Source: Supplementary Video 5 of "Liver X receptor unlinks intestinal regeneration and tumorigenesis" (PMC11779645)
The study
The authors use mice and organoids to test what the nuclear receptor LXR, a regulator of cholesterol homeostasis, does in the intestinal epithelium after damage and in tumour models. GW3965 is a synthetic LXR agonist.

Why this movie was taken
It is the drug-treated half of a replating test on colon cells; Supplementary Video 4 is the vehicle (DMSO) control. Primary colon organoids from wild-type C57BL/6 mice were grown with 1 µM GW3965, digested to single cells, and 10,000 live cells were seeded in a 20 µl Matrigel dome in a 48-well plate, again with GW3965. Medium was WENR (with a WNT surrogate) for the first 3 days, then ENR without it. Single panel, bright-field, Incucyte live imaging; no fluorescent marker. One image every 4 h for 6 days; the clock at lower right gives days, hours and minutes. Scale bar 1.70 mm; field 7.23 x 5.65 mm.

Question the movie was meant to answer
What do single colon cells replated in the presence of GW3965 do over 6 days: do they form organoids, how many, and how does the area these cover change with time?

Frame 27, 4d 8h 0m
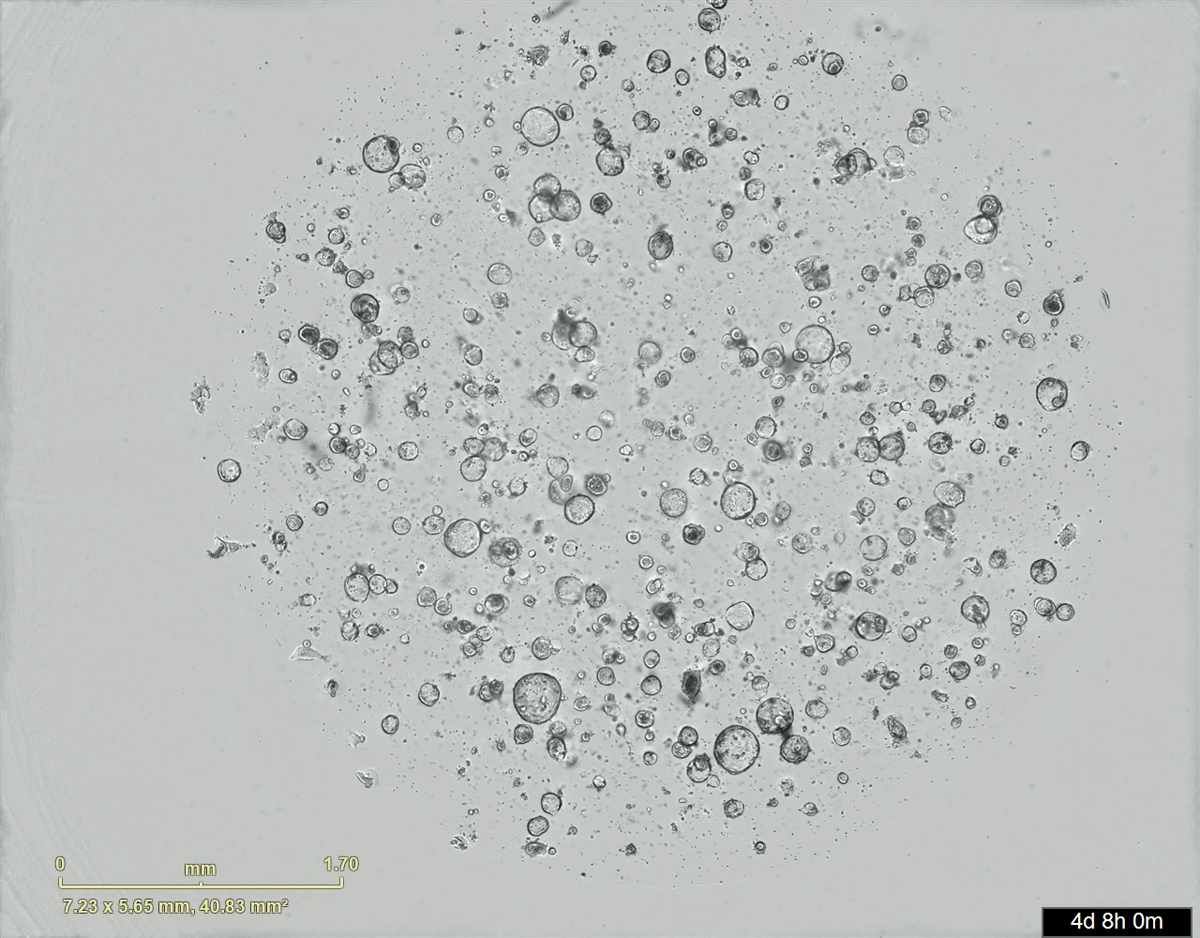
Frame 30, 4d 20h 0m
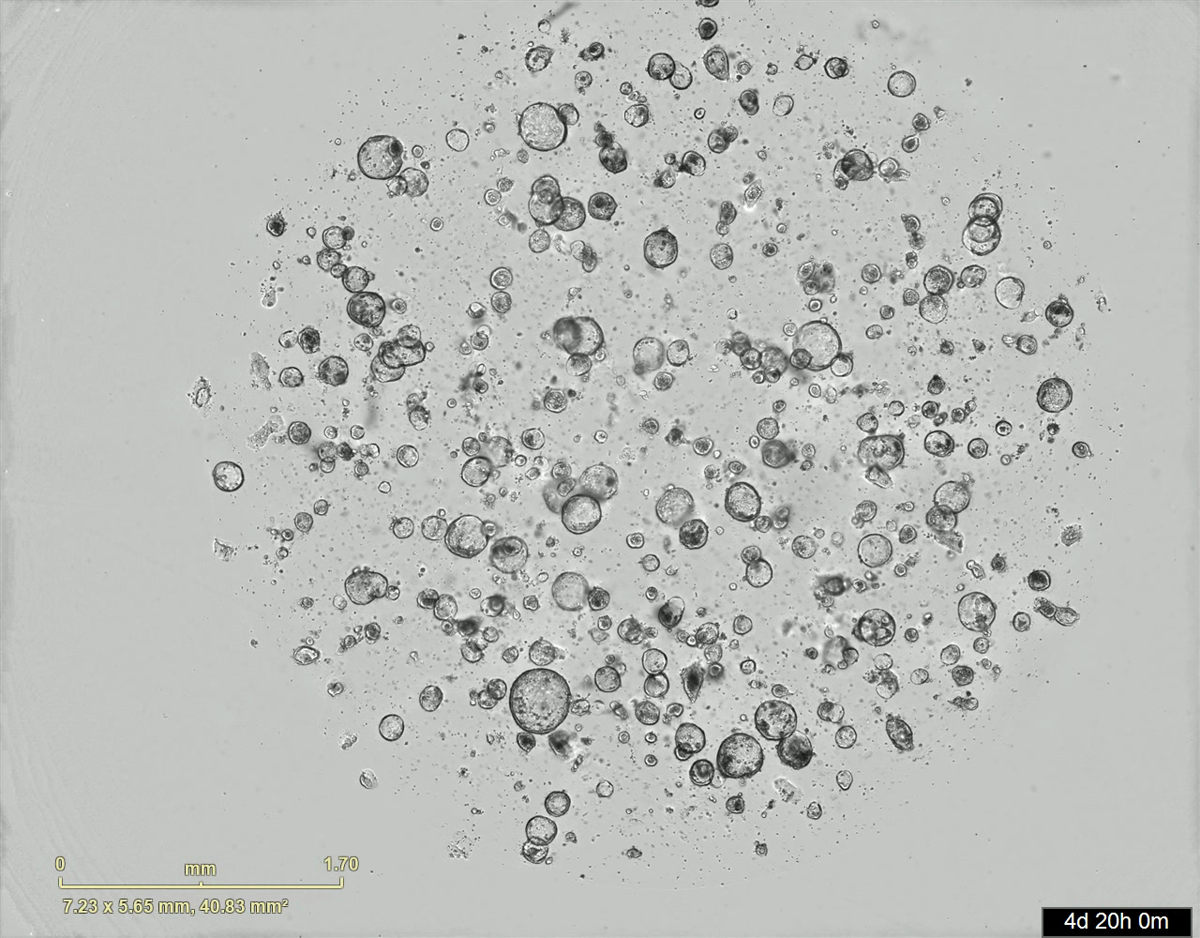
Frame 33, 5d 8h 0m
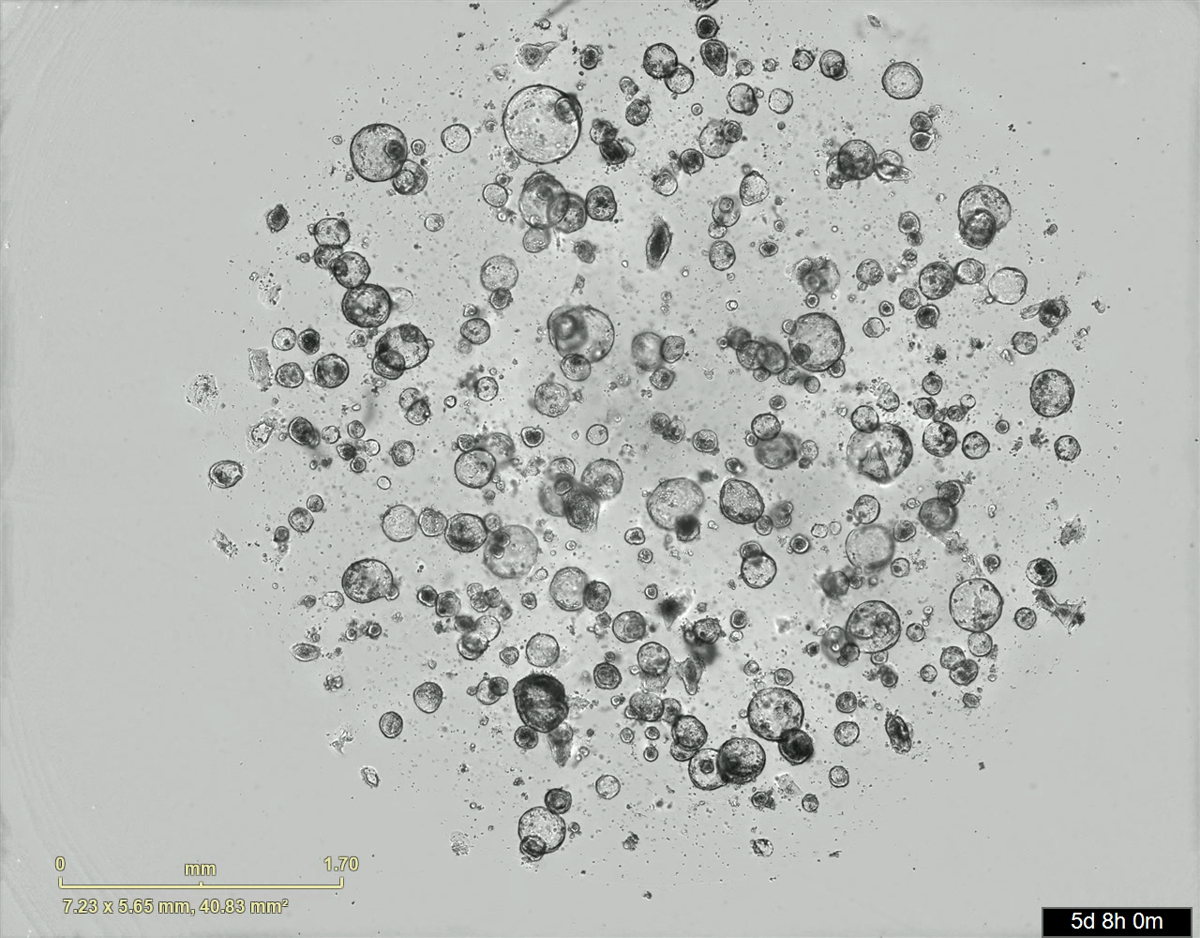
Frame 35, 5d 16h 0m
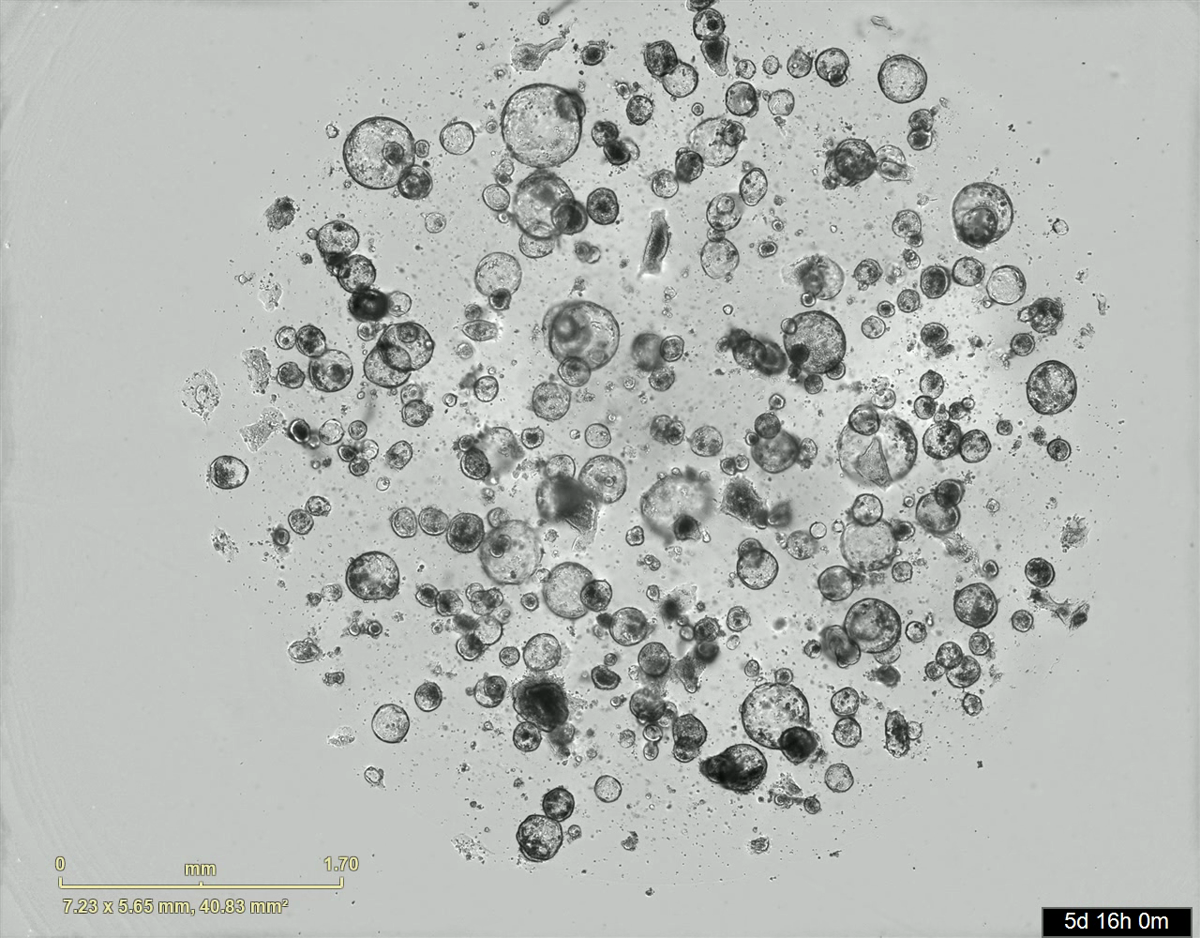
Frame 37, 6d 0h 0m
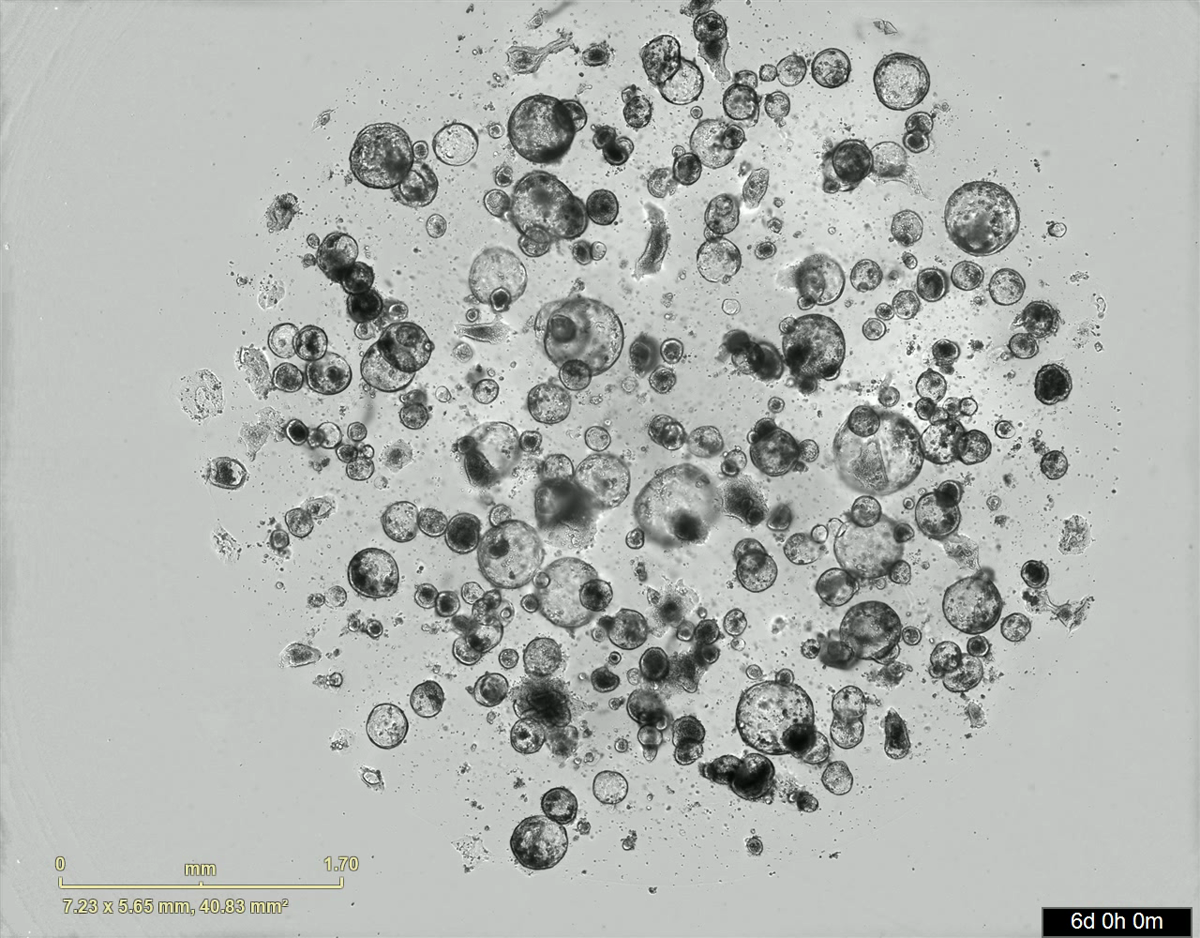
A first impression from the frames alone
A wedge-shaped internal sheet or fold persists inside the fused cyst. Seen: two touching cysts share a flattened border at 4d 12h and one oval outline replaces them by 4d 16h. From about 5d 0h a sharp-edged triangular sector is visible inside the outline, clearest from 5d 4h to 5d 16h. It stays as the cyst enlarges and is fainter but still present at 6d. My note 9 said no partition remained. There is no complete one, but this structure was not explained. Inference: the double wall between the lumens may have been perforated and retracted to a curtain or crease still tethered to the outer wall, so fusion would leave a slowly remodelled septum. A wall fold, or a flat body at another depth, would look similar. Known: fusion of epithelial lumens requires the two apposed walls to open and rejoin at their edges, so a leftover septum is plausible.

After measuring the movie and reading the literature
Wedge in cyst is a separate overlapping organoid
The triangular "partition" seen inside one fused colon organoid is a third, separate small organoid that was already growing beside the pair about two days before they fused, then took a triangular shape and came to overlap the swelling cyst in the image.

The test that would settle depth, a z-stack, cannot be run on this single-plane movie. The claim below concerns one cyst.

Two colon cysts in the GW3965 well appear to merge between 4d 12h and 4d 16h: frame 28 shows two bodies with a straight wall between them, frame 29 one oval. A sharp triangle is later seen within the outline. The first reader asked whether it is what remains of the wall. The pixels say it is not.

Followed backwards, the triangle is a third small organoid below the pair. It is visible in 14 of 14 frames from 2d 12h (frame 16) to frame 29: a ragged speck, then a scalloped body, then a smooth oval still outside the cyst after the wall has gone. In frame 30 it is pointed, and by frames 31-32 triangular, partly protruding beyond the cyst. None of it lies inside the hand-drawn cyst outline in frames 26, 28 and 29; 6% does in frame 30, 45% in 31, 99% in 33. Over eight steps, 73-100% of it is covered by its successor, and it has no overlap with the former wall in frames 26-30. Its upper tip then extends inward while its lower tip stays put, after drift correction. Its edges are sharper than the nearby cyst margin in 6 of 6 frames measured, which fits an object at another depth.

Some measurements weaken the story. The organoid touches the cyst by frame 29, and the gap in frame 28 is narrow; clear background is measured only in frames 26-27. Frame-to-frame overlap falls to about 0.6 IoU in frames 29-32, exactly when it changes shape. Its area jumps on contact, and by frame 34 it covers about half of the former wall line. So contact with, or joining, the cyst remains possible (about 4%).

Comparisons are few: 0 of 3 other apparent mergers, one each in this movie, DMSO Video 4 and Video 3, left a wedge. In DMSO one round body flattened into a sharp-edged sheet without fusing. Why such bodies flatten, and whether on plastic, is untested; no drug effect is claimed.

The source paper reports plating efficiency and area; the passages and Extended Data Fig. 8 examined do not address fusion or partitions. Fusion by opening of apposed walls, with later retraction of internal ducts, is described by light-sheet imaging (PMC7903752), and bright-field overlap across focal planes is a stated limitation (PMC9645660). The triangle is real; reading it as a septum is a projection artefact, and nothing new is left.

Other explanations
1. Retracted septum or curtain left by fusion (first reader); about 2%. For: timing within a day of fusion, and late overlap with the border line. Against: it exists outside both cysts about 52 h before, and extends in from below. Two of the first reader's refutation criteria are met in projection; the z-stack version is untested.
2. Fold or crease of the cyst wall; about 1%. Same evidence against; it is a textured, closed outline growing about threefold.
3. The third organoid is real but has attached to or joined the cyst wall; about 4%. For: contact from frame 29, shape change and area jump on contact, lower tip at the cyst margin from frame 33. Against: its outline stays closed and sharp to frame 36. Needs z-stacks; cannot be excluded.
4. Drift, duplicate frame or display artefact; below 1%. Frame 30 is offset by about 3 px, and the trend survives drift correction.
Separate point: dark marks in the middle of the fused cyst in frames 29-31 (about 870-890, 443-455) may be luminal debris or a brief border remnant. They are not the wedge and cannot be told apart here.

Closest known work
Nearest: PMC9645660 (OrganoID; opened, passages read): organoids move across focal planes and the software cannot distinguish organoids overlapping across the focal plane. Same: overlap in single-plane bright-field. Differs: a software limit, not a flat body mistaken for a septum.
PMC7903752 (opened, passages read): light-sheet imaging of fusion; touching monolayers open, the opening widens, and duct-like structures inside a large, presumably fused organoid retract and rupture. This is the known form of what the first reader proposed. Differs: human cholangiocarcinoma organoids, 30-min stacks.
PMC12238380 (opened, one passage read): neighbouring lumens in MDCK cysts fuse by breaking the junctions between them; relevant to the merger only.
Searches for organoids flattening on plastic gave no direct match in titles or openings. What is left as new: nothing beyond this one illustration.

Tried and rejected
Wedge edges continuing from the shared border: none; overlap with the border strip is 0 in frames 26-30, then rises to 54% of the strip by frame 34 as the wedge extends from below. Drift: too small, and corrected for. Focus: wedge sharper than the margin. Vertical kymograph: of limited use, several edges cross. My first draft said clear background lay between the organoid and the pair in frame 28; the profile shows only a narrow, greyish gap there, so that claim now rests on frames 26-27. A dark body beside a large cyst near (487,471) is a separate cyst that collapsed next to its neighbour. Fusions and flat bodies were not counted across any well, so no rate or drug comparison is claimed.

